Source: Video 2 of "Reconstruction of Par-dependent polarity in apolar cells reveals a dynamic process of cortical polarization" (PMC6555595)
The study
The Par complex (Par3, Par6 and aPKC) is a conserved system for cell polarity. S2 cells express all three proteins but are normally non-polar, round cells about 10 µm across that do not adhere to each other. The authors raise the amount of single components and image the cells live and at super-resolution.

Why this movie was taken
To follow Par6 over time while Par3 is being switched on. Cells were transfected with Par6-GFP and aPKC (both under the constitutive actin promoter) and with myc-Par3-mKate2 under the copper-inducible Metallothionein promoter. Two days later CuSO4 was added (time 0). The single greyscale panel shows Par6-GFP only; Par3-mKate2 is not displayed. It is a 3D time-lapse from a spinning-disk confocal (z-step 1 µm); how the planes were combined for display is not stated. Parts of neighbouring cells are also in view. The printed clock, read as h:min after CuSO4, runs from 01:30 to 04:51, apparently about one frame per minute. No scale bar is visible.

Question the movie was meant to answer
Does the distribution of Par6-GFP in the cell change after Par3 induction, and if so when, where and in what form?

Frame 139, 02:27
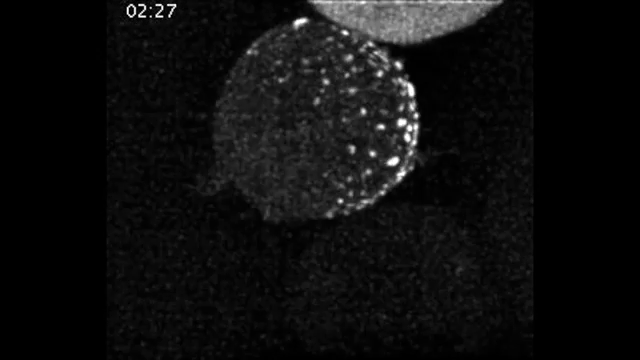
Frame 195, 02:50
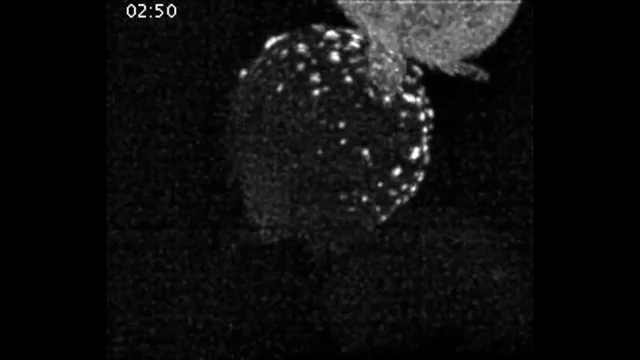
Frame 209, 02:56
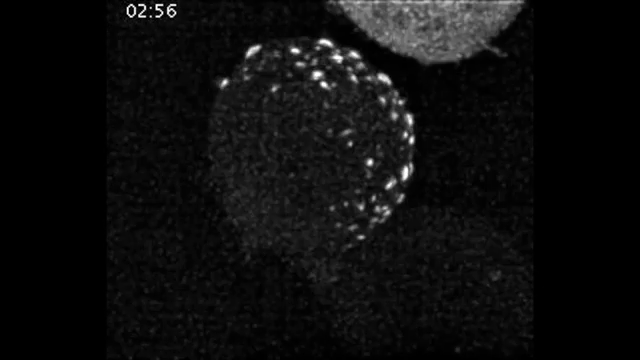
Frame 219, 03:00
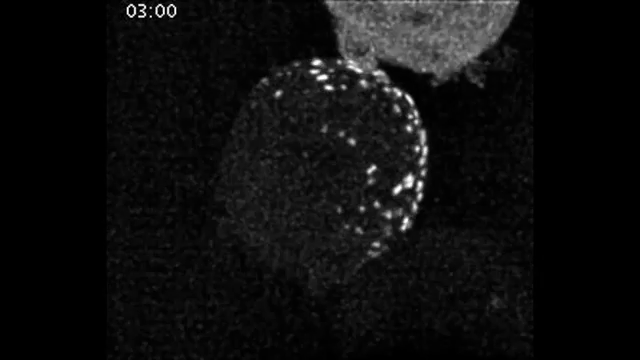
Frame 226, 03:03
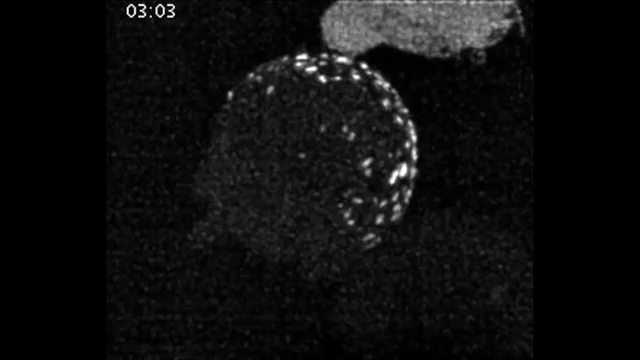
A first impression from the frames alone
Competition seems to be settled at the scale of the domain but arrested at the scale of clusters. Seen: the domain becomes one-sided within about an hour of the first puncta, and small dots give way to fewer, brighter clusters by 02:30. Yet many separate clusters then persist for more than two hours and never collapse into one or a few, although the soluble haze continues to fall. Established: simple mass-conserved polarity models and liquid coarsening usually progress toward fewer, larger domains. Inference: something may stop coarsening locally, such as cytoskeletal fences, gel-like assemblies, a membrane-binding limit or active turnover by aPKC, while a separate longer-range process picks the side.

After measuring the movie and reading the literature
Polarity clusters persist without merging into one
In the one cell followed here, the polarity protein Par6 gathers into a few dozen patches, mostly on one side, that do not merge into one during the movie; the paper already says so, and neither a true arrest of growth nor a contest between sides is shown.

When Par3 is switched on in a round S2 cell, Par6 leaves the cytoplasm and appears at the cortex as dots that become islands. The first reader noted that one side wins at the scale of the cell while islands never merge into one, and suggested that coarsening is arrested locally.

The limits come first. This is one cell of one, seen in projection. 3D tracking, photobleaching and further time courses cannot be done here, so cause is untested.

Persistence is real. The file contains 202 distinct images at one per minute. Objects fall from about 67 at 02:14 to about 37 by 03:04 and stay near 31-42. With every frame degraded to the quality of the last ones, there are still 26-45. The strictest threshold shows no fall, and all thresholds rise after 04:40. Several islands also persist in 3 of 3 other movies opened, two by segmentation and one by eye.

Three parts need correcting. 'Arrested' is too strong: mean area rises 1.3- to 1.75-fold after 02:30, and merges and splits run well above a noise null up to 03:20, although that null does not remove crossings in projection. The falling haze is partly fading: a neighbour without puncta loses two thirds of its signal, and the haze-to-neighbour ratio moves only from 0.07 to 0.05 in the last hour. Competition between sides is not seen: the first puncta already lie on the right, and after 04:20 polarity drops from 0.58 to 0.35 by spreading, rolling or focus change.

The best account, at about 55%, is a multi-island state in which fusion and fission roughly balance while Par3 supply still rises. Hidden slow coarsening is the main rival: the one 8-hour cell measured has larger islands, though published replicates at 8 h, 0.49 and 1.10 square micrometres, straddle the 2.5 h values of 0.54 and 0.50. Membrane attachment probably matters, since Par3 lacking it collapses into a sphere. Actin fences alone are unlikely from the one Latrunculin cell. Gel ageing and saturated coexistence remain open.

The paper already says this. It states that islands 'were never unified into one large island' despite fusion and fission, names mutant exceptions and proposes cell-scale patterning coupled with local phase separation. Fig 5C is this very cell. Fig 11I also draws on this movie, but I read only its caption. What remains is a time course of island number and size in one cell, which is a hint only. Interest is low.

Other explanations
Not all are exclusive.
1. Slow coarsening hidden by new Par3 and projection (30%). For: area growth; larger islands in Video 3. Against: no sustained fall in count after 03:00; published mean area is 0.52 um2 at 2.5 h (replicates 0.54, 0.50) and 0.78 at 8 h, but the 8 h replicates are 0.49 and 1.10 and the constructs differ.
2. Ageing into a gel (20%, contributor). For: Par3N/Par6beta droplets turn gel-like in vitro and rarely fuse after 20 min (PMC7211019). Against: islands change shape and fuse within minutes (Fig 5E).
3. Actin fences as sole cause (10%). Against: in the one Latrunculin cell, 9-16 objects remain up to 267 min. Limit: the same coarse segmentation gave 11 before the drug, so it cannot exclude partial merging.
4. Saturated peaks coexisting (15%, contributor). Predicted when protein is in excess (PMC8116050). Untested here.
5. Membrane attachment limits coalescence. For: Par3 lacking the membrane region collapses into one sphere (Fig 13C). Untested in this movie; fits the main explanation.
6. aPKC-driven turnover. Non-phosphorylatable S980A gives a transient dome that later separates into islands (Fig 13B): partial support, since separation is delayed but not lost.
7. Artefact of bleaching, noise or padding: rejected for persistence (SNR matching); accepted for much of the haze decline, especially the last hour.

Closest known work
Nearest: PMC6555595 (source, text and figures opened): same cell, states non-unification and the local-plus-global explanation. Left as new: only the minute-by-minute count and size in one projected cell.
PMC6524966 (passages opened): fly neuroblast Par foci grow into discontinuous patches that do then coalesce into a cap by actin-dependent flow; same patch stage, different ending.
PMC7211019 (passages opened): Par3/Par6 condensates fuse, exchange in seconds in cells and gel in vitro; a candidate reason, not on an S2 cortex.
PMC8116050 (passages opened): yeast Cdc42 sites switch from competition to coexistence when protein is raised; same logic, other proteins.
PMC7563139 (abstract opening only): theory of compete versus coexist.

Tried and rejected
A threshold scaled to bleaching gave a false rise to over 100 clusters after 04:00; the noise-only null gave equal or higher birth and death rates, so SNR matching replaced it. A fixed 30-grey threshold gave 38-54 objects after 03:00 with areas shrinking as signal bled away. Video 1 segmentation merged islands. Cell outline fits after 04:10 are loose, so late polarity values are approximate. The bright neighbour hides part of the top rim in some frames, which adds scatter to counts.

